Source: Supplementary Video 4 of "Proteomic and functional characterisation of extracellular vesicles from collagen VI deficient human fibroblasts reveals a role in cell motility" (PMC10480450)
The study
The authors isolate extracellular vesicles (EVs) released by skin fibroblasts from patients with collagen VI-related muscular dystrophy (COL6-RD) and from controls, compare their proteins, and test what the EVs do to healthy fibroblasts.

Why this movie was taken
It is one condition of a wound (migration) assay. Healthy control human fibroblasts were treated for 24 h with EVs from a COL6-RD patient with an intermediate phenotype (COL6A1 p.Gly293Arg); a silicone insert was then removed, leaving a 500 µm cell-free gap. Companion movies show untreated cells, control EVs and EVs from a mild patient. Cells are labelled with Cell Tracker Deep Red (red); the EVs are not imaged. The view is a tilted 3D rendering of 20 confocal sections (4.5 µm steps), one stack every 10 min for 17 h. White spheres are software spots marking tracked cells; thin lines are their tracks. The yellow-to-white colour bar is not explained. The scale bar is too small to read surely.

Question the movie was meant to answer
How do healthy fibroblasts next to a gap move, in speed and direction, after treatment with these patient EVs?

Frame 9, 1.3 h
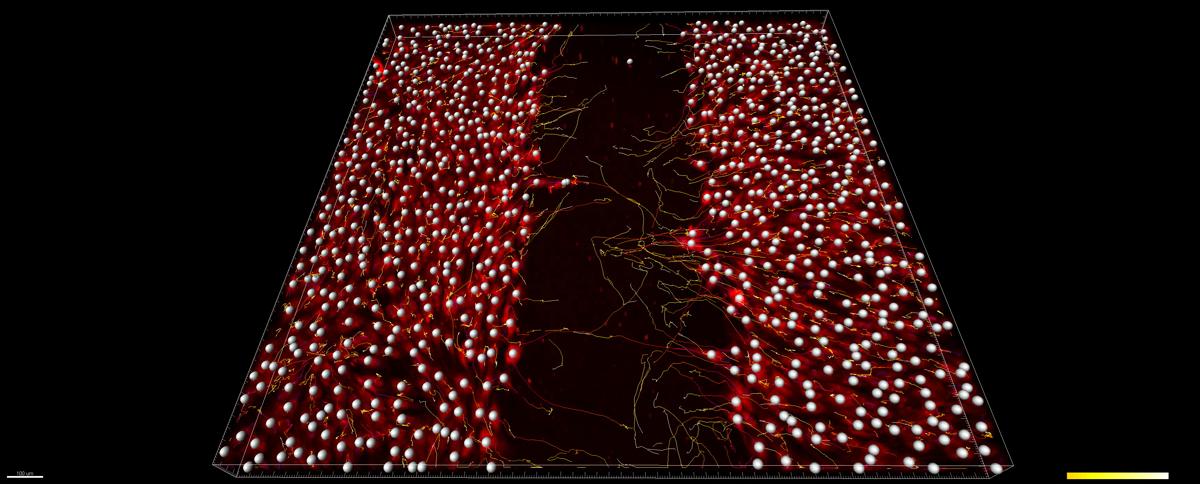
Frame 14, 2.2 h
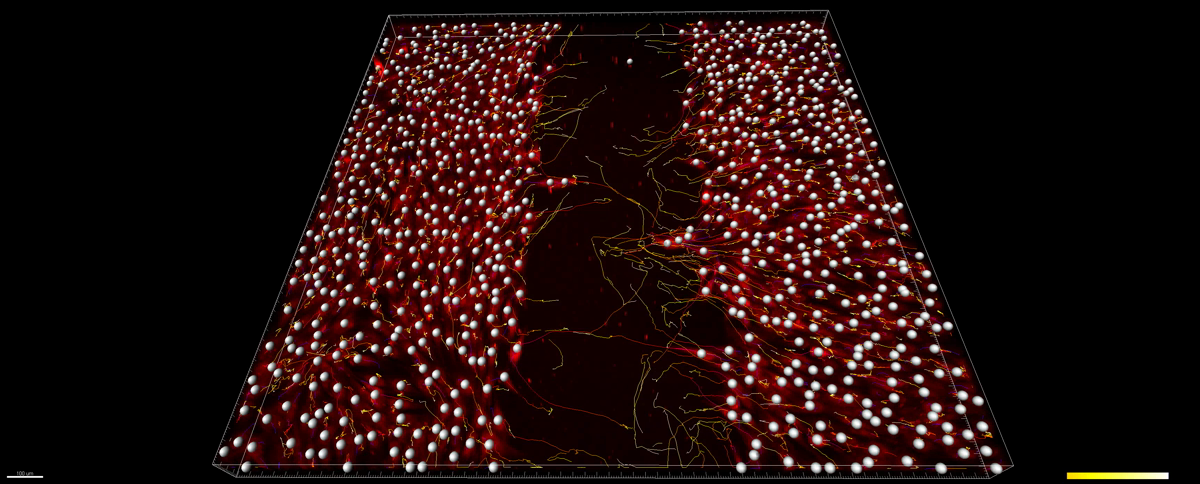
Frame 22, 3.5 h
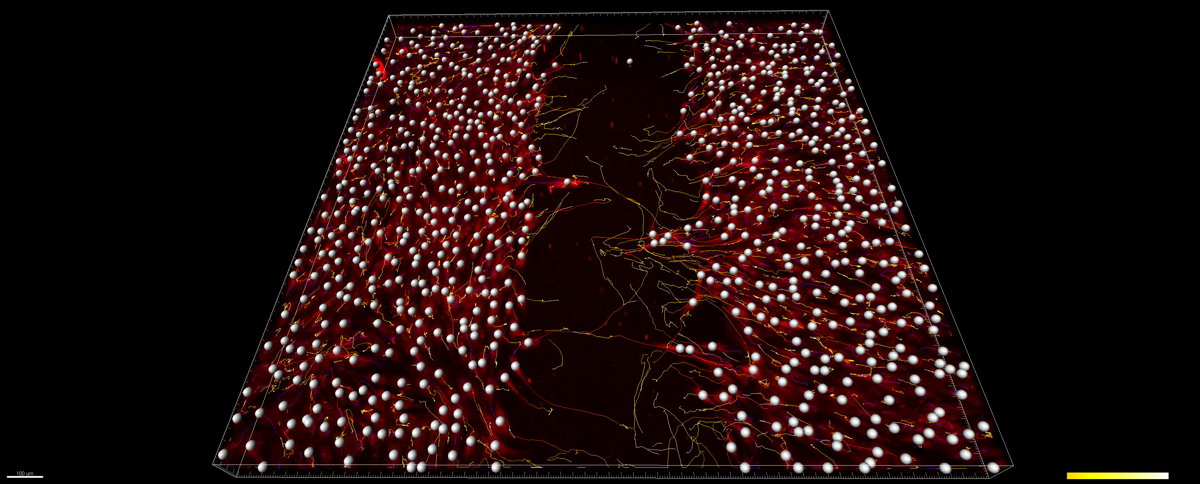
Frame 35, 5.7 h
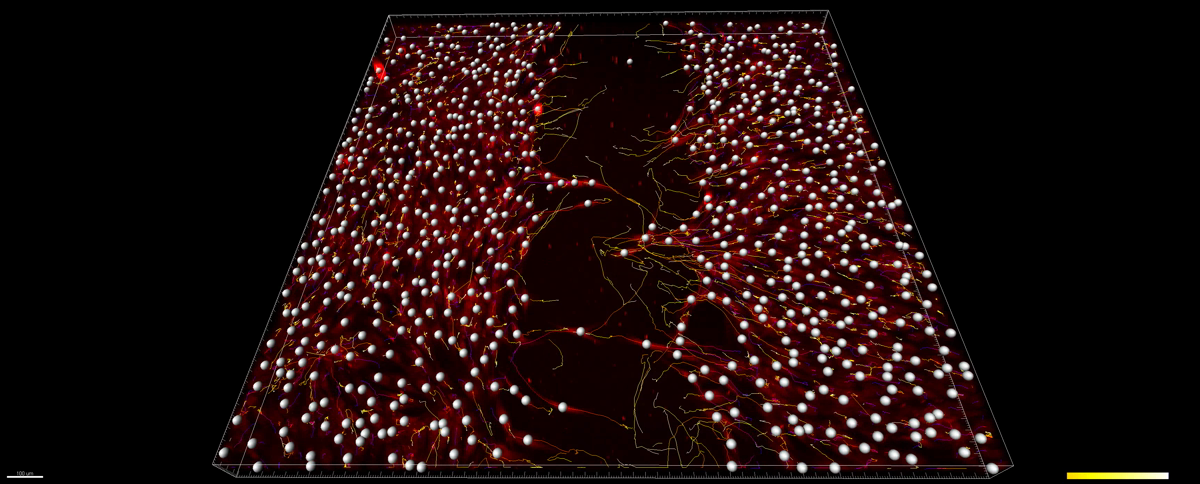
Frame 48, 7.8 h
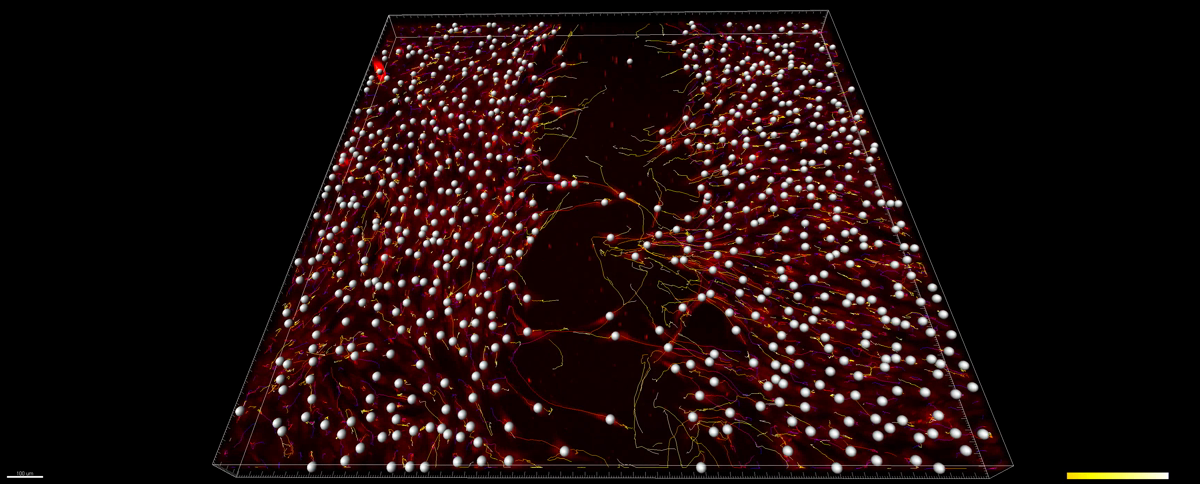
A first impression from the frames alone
New leaders of the late-starting sheet emerge from edge cells that have just divided. Seen: the parallel-aligned margin stays put apart from one cell sliding along a body already in the gap. Edge cells there then round up and divide, and daughters become main invaders within one to two hours, one reaching nearly 90 µm per hour. Known: mitotic rounding dismantles many adhesions, and daughters respread with a new polarity. Inference: division may free an edge cell from the alignment its neighbours impose and let it aim at open space, so mitosis could set when an aligned edge starts to invade. Only three events are involved, the third is probable, and non-dividing cells near the old protruding body also advance.

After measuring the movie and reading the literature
Just-divided edge cells dart into the gap
At one slow-starting edge of a fibroblast sheet, three of four cells that divided there sent a daughter into the empty gap within 90 minutes, but at least five undivided cells left the same edge, and at most one of four divisions seen at other edges did the same, so division is not shown to be the cause.

No causal test can be run on these movies, and repetition mostly went against the idea: at most 1 of 4 divisions at other margins gave a prompt exit. What remains is a real but local pattern.

Healthy fibroblasts treated with patient EVs face a gap about 480 um wide. The right sheet invades early; the left, whose cells lie parallel to the border, starts late. The reader proposed that its new leaders are daughters of edge cells that have just divided.

The events are there. An edge cell at px (513,352) is compact and bright from f3, round by f15-17 and two at f18. Its adv stayed within -4 to +6 um for 2.8 h. The daughters separate along the edge, yet both turn into the gap and exit at f23 and f27, at up to 75 and 90 um/h, later 335 and 290 um out. A second cell divides at f22-23; one daughter leaves within 40 minutes at up to 91 um/h. The reader's uncertain third is clear: strong rounding at f32-35, division at f36, one daughter out at f43, though at only 43 um/h. A fourth, missed division at f18-19 sends one daughter more slowly along the old protruding body. So 3 of 4 divisions, and 4 of 8 daughters, gave an exit within 90 minutes.

On the same margin undivided front cells left in 1 of 55 windows of 90 minutes and 5 of 54 of 150 minutes. Windows overlap and the case was chosen beforehand, so this describes the field and is not a test.

The claim that mitosis sets when an aligned edge begins to invade is not supported. An undivided cell moved out from about f4 and exited at f20, before any daughter; at least four other undivided cells left by f44, one reaching 239 um and moving faster than the third division's daughter. In the mild-patient movie a clear division on a parallel margin gave no invader in over nine hours, and an ambiguous one gave a slow exit. On this movie's right margin one sister left after five hours and the other never did. The control-EV movie gives one less clean supportive case; the untreated movie gives no clean edge division.

Whether division resets polarity, or only ends the pause of a late-cycle cell about to go, is untested: neither cycle stage nor adhesion is imaged.

The paper reports only population speed and straightness. The nearest paper opened shows that normal daughters refill the mother's footprint; another couples division to keratinocyte sheet migration. I found no report of this behaviour in a limited search.

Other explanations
1. Removal of a pause (about 28%): a late-G2/mitotic cell does not migrate, so an outermost cell about to leave is held and then released. For: parents A-D were at or just beyond the margin (+2 to +17 um shortly before division), and A was compact and bright from f3 to f17. Against: undivided front cells rarely left in the same windows (1/55). The movie cannot separate this from the main reading.
2. Position, local crowding and chance with small n (about 27%): cells beside free space leave anyway. For: at least five undivided leavers here; undivided front cells on the other seven margins leave in 12-31% of 15-frame windows; no prompt repeat in at least 3 of 4 divisions elsewhere. Against: 4/8 versus 1/55 on this margin.
3. Tracking or display artefact (under 3% for A, B and D): spot splits without rounding occur (f34-35 at (524,153); f30-32 at (508,435)) and were not counted; in the counted events the red body itself rounds and becomes two.
4. Patient-EV effect: cannot be judged; one field per condition.

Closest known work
Nearest opened: PMC7614879 (passages read; MCF10A and a Ras model). Mitotic rounding with partial de-adhesion; normal daughters respread along retraction fibres into the mother's footprint, Ras-activated ones escape it. Same: division as a point where shape memory is kept or lost. Different: epithelial, no gap, no leaders.
PMC6131553 (passages read; keratinocyte sheets): divisions tend to be parallel to collective migration and the nucleus moves forward before mitosis. Same: division coupled to migration polarity. Different: no wound edge; division follows existing migration.
PMC6110746 (abstract only): followers pull on and so select future leaders; a competing non-mitotic cause.
PMC9214262 (abstract only; trunk neural crest): migratory position and asymmetric division in relation to fate.
What is left as new: only the sighting that on one parallel-aligned fibroblast edge, daughters of three of four dividing cells left within 90 minutes. Ten searches found no report of it; older cell-cycle and motility literature is poorly covered by this search, so absence is weak evidence.

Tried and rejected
Automatic spot-split counting: 1252 raw splits in the main movie, mostly spot flicker; rejected. Its 38 um limit missed division B, so every event was judged by eye. A ring-brightness detector ranked D, C and A high, but most of its candidates elsewhere were spread bright cells, not mitoses; B was not in its printed top list, so further divisions may be missed, and some 'undivided' cells may have divided unseen. The f30-32 spots at (508,435), the start of a main invader, show no rounding and are called undivided. Video 3 right margin near (705,425), f29-30: several spots appear at once, unclear, not counted. A pooled rate across movies was not computed because spots are lost in videos 2 and 3 (810->389 and 743->284 detections). No causal test is possible.

